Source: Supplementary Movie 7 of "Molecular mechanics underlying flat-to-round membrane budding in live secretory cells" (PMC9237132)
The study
The authors use super-resolution STED microscopy to film the plasma membrane of cultured bovine adrenal chromaffin cells, which are stimulated by a 1 s depolarization, and ask what physical forces shape the membrane during endocytosis. They combine this with a computed model of membrane bending.

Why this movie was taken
It compares an observed membrane with the model. Left: side view (XZ plane, fixed Y) of the membrane at the bottom of a live cell, labelled green with PH-mNeonGreen, which binds PtdIns(4,5)P2 in the plasma membrane; the cell interior should be upward. Scale bar 500 nm. The clock runs from 0.05 to 19.7 s, about 0.05 s per frame, played in real time; how its zero relates to the depolarization is not stated. Right: the model profile fitted to each frame, axes X and Z in nm, with the fitted pulling force f_pull (pN) printed. The right panel is computed, not imaged.

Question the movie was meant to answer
How does the shape of the membrane behave over time, and how well does the fitted model reproduce it?

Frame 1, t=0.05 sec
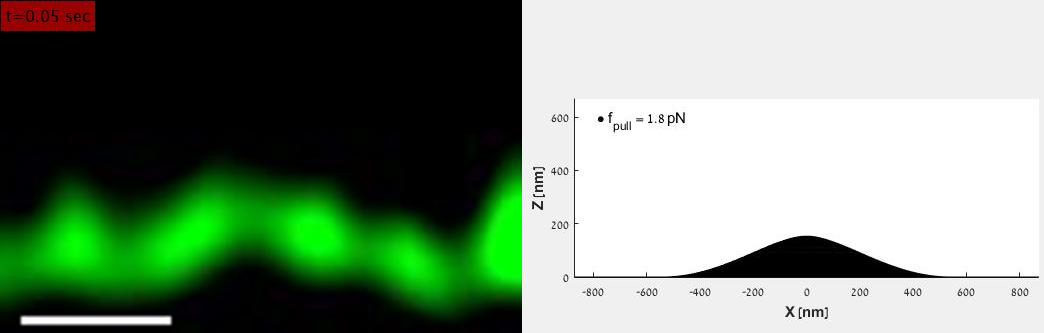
A chromaffin cell secretes catecholamines by fusing dense-core vesicles with its plasma membrane when depolarization lets calcium in, then recovers membrane by endocytosis. To make a vesicle from flat membrane, it must bend a bilayer against its stiffness and tension: the patch is drawn inward into a dome or Λ shape, then narrowed at the base into an Ω and cut. Other work in these cells implicates both actin filaments and dynamin in the inward pulling, and dynamin in the constriction (PMC10761761). This movie sees neither protein. PH-mNeonGreen marks PtdIns(4,5)P2 on the cytosolic leaflet, so it traces where the membrane lies, and the model infers what inward force would hold that shape.

At this moment the membrane is already bent, but only shallowly. It arches toward the cytosol in a broad dome with an open base and no neck, leaving a dark pocket of extracellular space beneath. The fit makes this a smooth hill about 155 nm high and 1 µm across, held by 1.8 pN, a load that a few actin filaments or motors could probably supply. The real membrane is less regular: its crest is broad and lopsided, its label is patchy, and neighbouring stretches are raised too. This dome could be an early endocytic pit, a dome left by an earlier bend that went no further, or resting undulation. A collapsing fusion site is less likely, since in these cells such bends form away from fusion sites (PMC10761761).

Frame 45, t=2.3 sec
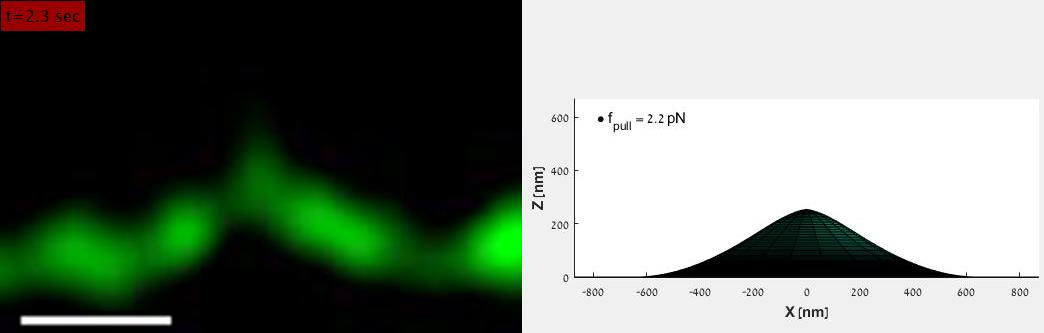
The patch spends about 1.7 s hovering, then is drawn inward in a first surge. Until then the dome only wavers, with its crest shifting sideways, its fitted height mostly between 140 and 200 nm and its force between 0.8 and 2 pN, no more than membrane undulation or weak, unsteady pulling would give. It then steepens to about 265 nm by 1.95 s, slips back to about 220 nm within 0.1 s, and at 2.3 s stands again as a peaked Λ of about 255 nm, open at the base, at 2.2 pN. The extracellular pocket beneath deepens from about 130 to 260 nm, so the membrane itself has moved.

A pointed apex suggests force concentrated on a small spot, probably by actin, since pressure spread over the patch would favour a rounder dome. A faint spike shows above the crest at 1.7 s, stands tall at 2.0–2.1 s and caps the apex at 2.3 s. It is probably a thin membrane tether; in other recordings from these cells, similar spikes on growing Λs are attached to actin filaments (PMC10761761). The smooth fit omits it, so 2.2 pN describes the broad hill.

Meanwhile PH-mNeonGreen fades by about a third along the pit and the flat membrane alike. In these cells a 1 s depolarization quickly lowers PtdIns(4,5)P2 and this probe with it (PMC12526769), which could explain the fading, but the stimulus time is unknown and defocus would look similar.

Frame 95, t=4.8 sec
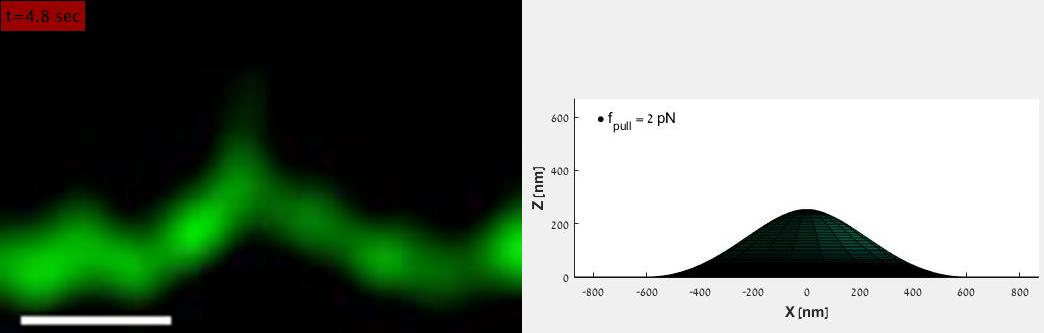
The pit makes no net progress: for 2.5 s the cell holds it as an open hill that repeatedly rises and sags. Its fitted height falls to about 200 nm by 2.8 s, climbs to about 285 nm at 3.3 s with the force briefly at 2.8 pN, sags to about 220 nm, rises again to about 275 nm at 4.0 s, and ends near 255 nm at 2 pN. At the low points the base spreads and the force is only 1.2–1.5 pN. No neck forms. A bent bilayer under tension should flatten if released, so something probably keeps loading or bracing it, unsteadily, perhaps actin or a curved protein coat.

The thin spike flickers. It shows at 2.6 s, stands about 0.4 µm above one shoulder at 3.0 s, is faint on the other shoulder at 3.5 s, springs to roughly 0.5 µm at 4.5 s, and is still on the crest at 4.8 s. At 2.6 and 4.5 s it appears at nearly full length within one 0.05 s frame. Growth at about 10 µm/s is implausible for an actin filament, so the spike probably swings into this single XZ plane instead of being extended afresh each time. The fit has a rounded top and still misses it.

PH-mNeonGreen is dimmest near 2.5–3 s on both pit and flat membrane and has begun to return by 4.8 s, so the dim spike and crest here partly reflect a membrane-wide dip.

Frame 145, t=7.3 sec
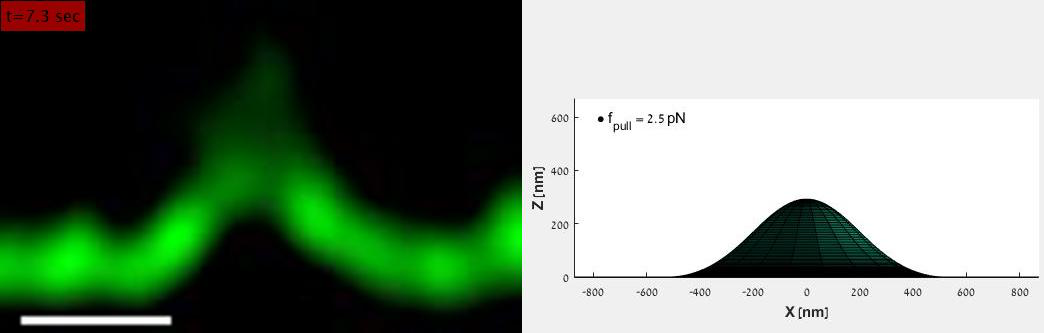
The pit breaks its stall, rising in steps and then recoiling. Its fitted height is about 235 nm at 1.9 pN at 5.6 s, but about 345 nm at 3.2 pN by 6.0 s. It then stays between about 285 and 355 nm until 6.8 s, with the force leaping between 2.3 and 4.1 pN as the crest sharpens and rounds. At 7.1–7.2 s the membrane slips back: the extracellular pocket beneath falls by about 100 nm and the fit reaches about 260 nm, before the pit partly recovers to 295 nm and 2.5 pN at 7.3 s, still an open Λ without a neck. Because the pocket falls with the fit, the recoil is real. Such surges and slips suggest an elastic bilayer under a pull that strengthens and slackens, probably from actin.

The spike is gone at 5.2 s, returns as a faint fan at 5.3 s, and by 5.5 s is a thin thread with a swollen tip, continuous with the crest. At 5.6 s the thread dims and its tip looks like a separate spot, so that spot is part of the tether and not a vesicle cut free. The same sequence repeats at 5.9–6.0 s, and at 6.8 s the spike is long and bent. At 7.3 s a faint, broad cap and spike cover the dimmed crest. If that cap is drawn-up membrane, the fit underestimates the pull there.

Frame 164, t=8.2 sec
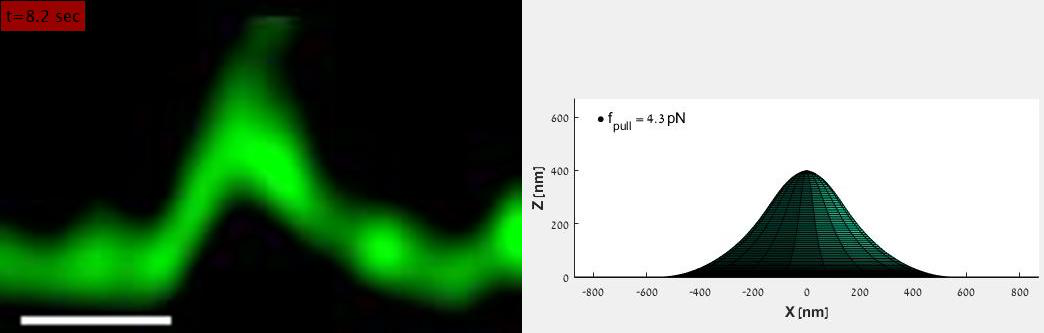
The pit rebounds from its recoil, overshoots, slips and rises again, so the pull is still unsteady. The fitted height climbs from 295 nm to about 430 nm within 0.25 s, as force reaches 4.4–4.6 pN by 7.5–7.6 s, roughly twice that of the early hill. It then sags to about 350 nm at 3–3.5 pN around 7.8–8.0 s, and returns to about 400 nm and 4.3 pN by 8.2 s. The membrane is now a steep Λ, still open at the base with no neck.

The extracellular pocket moves the same way but far less, from about 310 to 350 nm at 7.5 s and back to about 330 nm at 8.2 s. Much of the overshoot is therefore label gathering above the crest, at the foot of the spike, and only part is a deeper pit. The faint cap of 7.3 s probably was drawn-up membrane, since a bright slanting stem takes its place at 7.5 s.

The PH-mNeonGreen signal, weak at the crest at 7.3 s, is strong there by 8.2 s. More membrane lying in this plane could explain this, as could local PtdIns(4,5)P2 enrichment.

The spike shortens and sways but keeps returning to the apex, and by 8.2 s it merges into it through a tapering stem, favouring a tether continuous with the pit. The symmetric, round-topped fit captures neither this stem nor the unequal flanks, so its force remains that of the broad hill.

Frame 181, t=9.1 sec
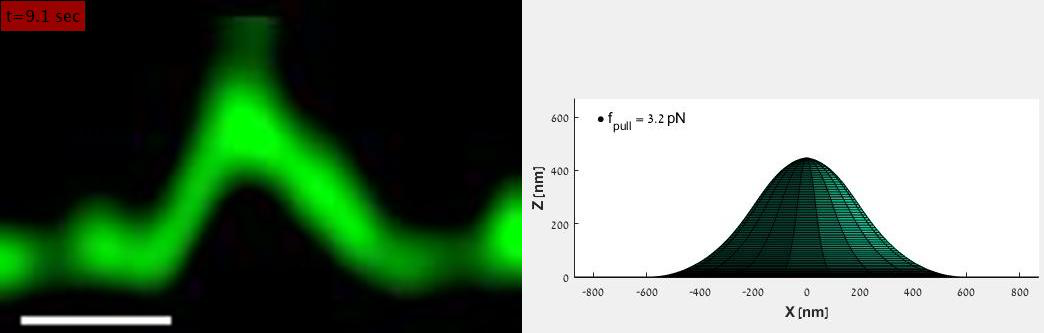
The pit deepens briefly, then gives much of it back, and the fitted force falls, so height alone no longer tracks the pull. Its fitted height rises from about 400 to 480 nm at 8.5–8.6 s, dips to about 410 nm at 8.7 s and ends near 450 nm. The extracellular pocket rises by about 70 nm at the same peak and then keeps only about 30 nm of that. The force drops from 4.3 to 2.6 pN within 0.15 s, while the height hardly changes, and then wanders between 2.3 and 3.6 pN, ending at 3.2 pN. The fitted crest is fuller and rounder than at 8.2 s. One possibility is that membrane is now easier to bend inward, through lower tension or a curved coat bearing part of the load. But so abrupt a drop also shows how sensitive the inferred force is to crest shape.

The base stays open, and its fitted width is, if anything, wider by 9.1 s, so constriction has not begun. The tether stays on the apex and mostly reaches the edge of the imaged region, hiding its full length; it shortens and tilts as the pit sags at 8.7 s, as if its pull had slackened. PH-mNeonGreen bright patches hop between flanks and crest, weakening my suggestion of stable PtdIns(4,5)P2 enrichment at the crest.

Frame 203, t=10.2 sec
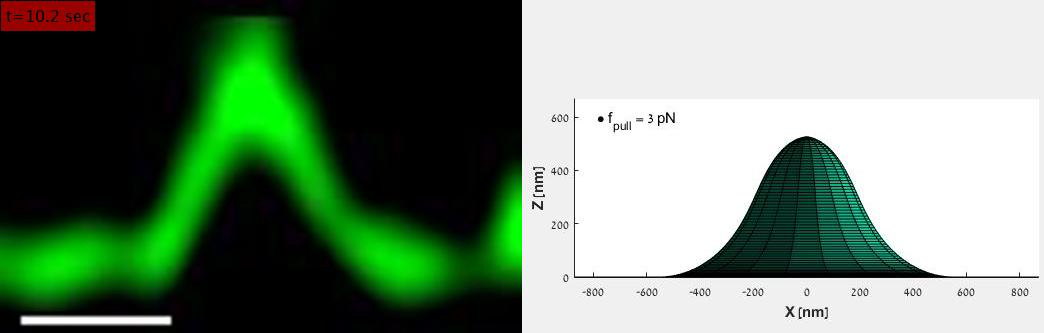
The pit, after pausing and sagging to about 420 nm at 9.3 s, is drawn steadily deeper, and this time the pull appears to lift the whole crest. The fitted height climbs in small steps from about 440 to 525 nm, and the extracellular pocket beneath the crest deepens by nearly 100 nm with it, so the rise is not just the fit following label on the apex. The sagging flank straightens, making the real Λ steeper and more even, as expected if the bilayer is drawn taut by a sustained pull, probably actin's.

The faint tether stem broadens, then PH-mNeonGreen brightens at its base. Membrane probably feeds into the stem as the crest rises, but the imaged region cuts off the top.

The force jumps between 2.3 and 4.1 pN until 9.6 s, then holds near 4 pN for almost half a second while the pit climbs, its steadiest high stretch so far. It ends at 3 pN when the fitted crest is rounder, which again ties it to crest shape. The fitted base stays about as wide as before and the flanks still splay outward, with no neck.

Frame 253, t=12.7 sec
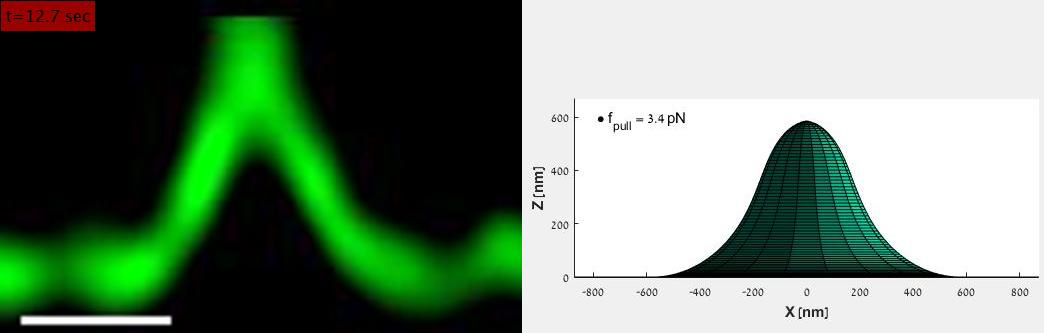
The pit stalls again for over 2 s, then jumps and sharpens toward its tether. Its fitted height hovers around 500–555 nm until about 12.6 s, then rises from about 510 to 585 nm within 0.1 s. The extracellular pocket rises at that moment too, to about 500 nm against 460 nm at 10.2 s, and becomes more pointed, so roughly half of the gain is the pit itself; the rest probably lies at the junction with the stem, which is brighter in PH-mNeonGreen. The membrane now resembles an inverted Y, as expected if a focused pull, probably from actin, draws crest membrane into the stem. More of the stem lying in this plane would look similar, and its top remains out of view.

While the height is nearly constant, the force swings several times between 2.3 and 4 pN, often within half a second, and reads 3.4 pN at the end. The swings mirror how broad or pointed the fitted crest is, so it is not a simple measure of progress; unsteady tugging on the summit or shifting label could both drive them. Bright patches still shift among crest and flanks, giving no sign of a lasting PtdIns(4,5)P2 domain. The base stays about 1.1 µm wide, so constriction has not begun, and the rounded fit still omits the stem.

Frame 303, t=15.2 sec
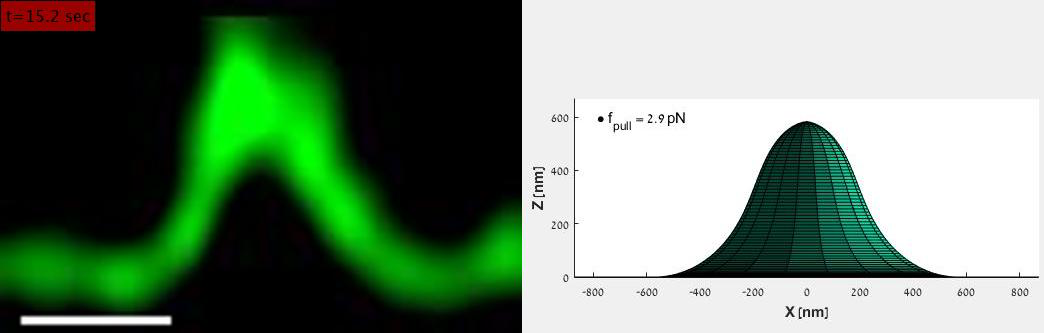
The pit stops deepening and its summit fills out. Its fitted height peaks near 645 nm at about 13.8 s, drops to about 555 nm near 14.5 s and ends near 585 nm, but the extracellular pocket stays at roughly 450–520 nm throughout, so these swings come mostly from the summit. The narrow stem broadens into the crest, turning the inverted Y into a Λ with a thick cap; the Y returns briefly at 14.4 s before a lopsided cap takes over. This weakens my idea at 12.7 s of a focused pull drawing crest membrane into the stem, since stronger point pulling should thin a tether. The load may instead be spreading across the summit, or the tether collapsing into it.

The PH-mNeonGreen cap is much thicker than either flank, so it probably contains folded or tubular membrane too fine to resolve, or membrane blurred in from neighbouring planes and by the microscope's coarser depth resolution. By 15.2 s it has a bright lobe and a dimmer shoulder, perhaps two unresolved folds.

The force dips from 3.5 to 2.5 pN with the lower, broader crest, rises to 3.6 pN at 14.9 s and ends at 2.9 pN. The smooth fit omits the thick cap. One flank steepens briefly at 14.8 s, but splays again, so there is still no neck.

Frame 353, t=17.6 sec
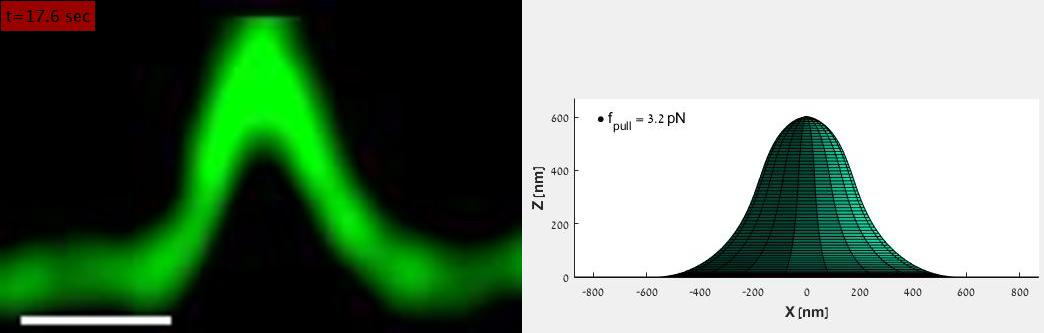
The pit holds its depth in an apparent balance between inward load and the bilayer's tension and stiffness, while its summit keeps changing. The fitted height mostly stays between 570 and 630 nm, with one short rise to about 645 nm at 16.3 s that relaxes by 17 s. The extracellular pocket fluctuates around 450–530 nm and ends near 500 nm, close to its depth since 12.7 s, so there is no lasting deepening.

The two lobes merge by 15.6 s, weakening my idea of paired folds. PH-mNeonGreen then fills the thick cap up to the edge of the imaged region until, by 17.6 s, it tapers into an even Λ. This also argues against a tether simply collapsing, since membrane still extends out of view. Fine tubules or membrane from neighbouring planes probably still thicken the cap.

Force dips to 2.4 pN at 16.3 s, when the crest is tall but full, climbs to 3.8 pN at 16.8 s, falls to 2.5 pN at 17.1 s and returns to 3.2 pN, mostly following how narrow the fitted crest is. Bright patches at the feet of the flanks vanish within a second, so they are not lasting PtdIns(4,5)P2 domains. The base remains about 1.1 µm wide, without the narrowing expected if dynamin were constricting a neck.

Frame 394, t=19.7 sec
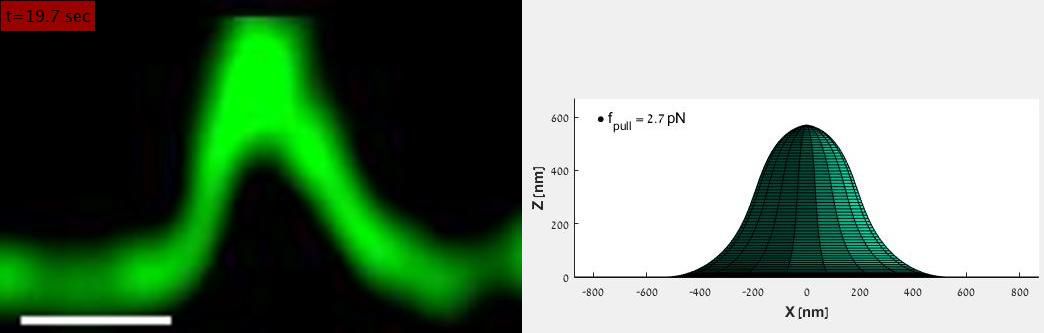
The pit ends the movie as it has been for about 6 s, a deep, open Λ held in the membrane. Its fitted height rises to about 665 nm at 18.2 s, the tallest of the movie, with the extracellular pocket reaching about 550 nm; both then relax, to about 575 and 500 nm. The force stays near 3 pN, touches 3.6 pN at 19.6 s and ends at 2.7 pN. One flank grows steeper and meets the flat membrane at a sharper corner, but the other still splays. The pocket is widest at its mouth throughout, so neither an Ω nor scission appears here. The PH-mNeonGreen cap looks briefly rounded, then narrows into a thick stem reaching out of view, so membrane probably still extends inward.

Across the movie, height rises nearly fourfold while force about doubles, from roughly 1.5 pN in the first seconds to 3 pN at the end, after a peak of 4.6 pN at 7.6 s. A point pull of about 3 pN is what modelling in this system suggests can draw membrane inward (PMC10761761). In the authors' separate simulation, force likewise levels off once the bulge is tall, and further growth comes with a narrowing base, which this pit does not show. The model follows overall height and width well, but misses the tether, thick cap and unequal flanks, so local forces remain unknown.

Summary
A chromaffin cell recovers membrane after secretion by bending its plasma membrane inward against stiffness and tension. PH-mNeonGreen, bound to PtdIns(4,5)P2, shows one patch doing so, unevenly. It starts as a shallow dome of about 155 nm in the fit (0.05 s), surges to a peaked hill of about 260 nm by 2 s, then rises and sags between about 200 and 300 nm until 5.6 s. It steps up to about 350 nm (6.0–6.8 s), truly recoils at 7.1–7.2 s, and rebounds past 400 nm at 7.5 s. It then deepens in bursts to about 480 nm at 8.5 s, 525 nm by 10.2 s and 585 nm by 12.7 s, after which it holds a deep Λ at about 550–665 nm. An intermittent spike, probably a tether, becomes persistent from about 8 s and broadens into a thick cap. The base stays about 1.1 µm wide in the later part, with no Ω or scission. The probe dims along the whole membrane between about 1.3 and 3 s and returns by about 5 s, possibly the PtdIns(4,5)P2 loss known after depolarization (PMC12526769), or defocus. Actin probably supplies the pull, with dynamin perhaps assisting (PMC10761761), but neither is visible here.

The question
The movie answers partly. The membrane's behaviour is clear: a shallow dome becomes a deep, open Λ by surges, recoils and stalls, then stays there (12.7–19.7 s). The smooth model reproduces overall height and width well: the real extracellular pocket deepens from about 150 to 500 nm and rises and falls with the fitted height. Forces are about 0.8–4.6 pN, averaging 1.5 pN early and 3 pN late. The model fits less well at 7.3–7.6 s, when it follows a dim crest and then partly the stem, and from about 10 s, when its summit lies roughly 100 nm below the brightest part of the cap and omits the stem and unequal flanks. Once the pit is tall, the fitted force swings by 1–2 pN within half a second, mainly with how broad the fitted crest is, so its quick changes should not be read as changes in pull. Force was inferred, not measured, so a matching shape does not confirm the force or its source. Constriction is untested because none occurred.

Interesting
First, a thin spike appears on the shoulder or apex from 1.7 s, before the main deepening, and later merges with the crest. It can appear at nearly full length within one frame, so it probably swings into view. In other recordings from these cells such spikes are attached to growing actin filaments (PMC10761761), so it may be a tether where actin grips the membrane. Confidence is moderate, since one plane can miss or mimic it. Volumetric STED with labelled actin, before and after acute actin disruption, would test this.

Second, neighbouring membrane is bumpy at 0.05 s, but one side is nearly flat by 15.2 s, while the other side stays uneven. The pit may draw on these folds as a membrane reserve, or rising tension may smooth them. Confidence is low, as folds could leave the plane. Measuring membrane area in three dimensions alongside a tension reporter would separate these.

Third, the deep Λ persists for about 6–7 s without narrowing. Pulling and constriction may be separable steps, or this pit may have stalled; in these cells a Λ often does not go on to an Ω (PMC10761761). Confidence is high for the persistence, low for the cause. Longer recordings with labelled dynamin, with and without dynamin inhibition, would distinguish them.

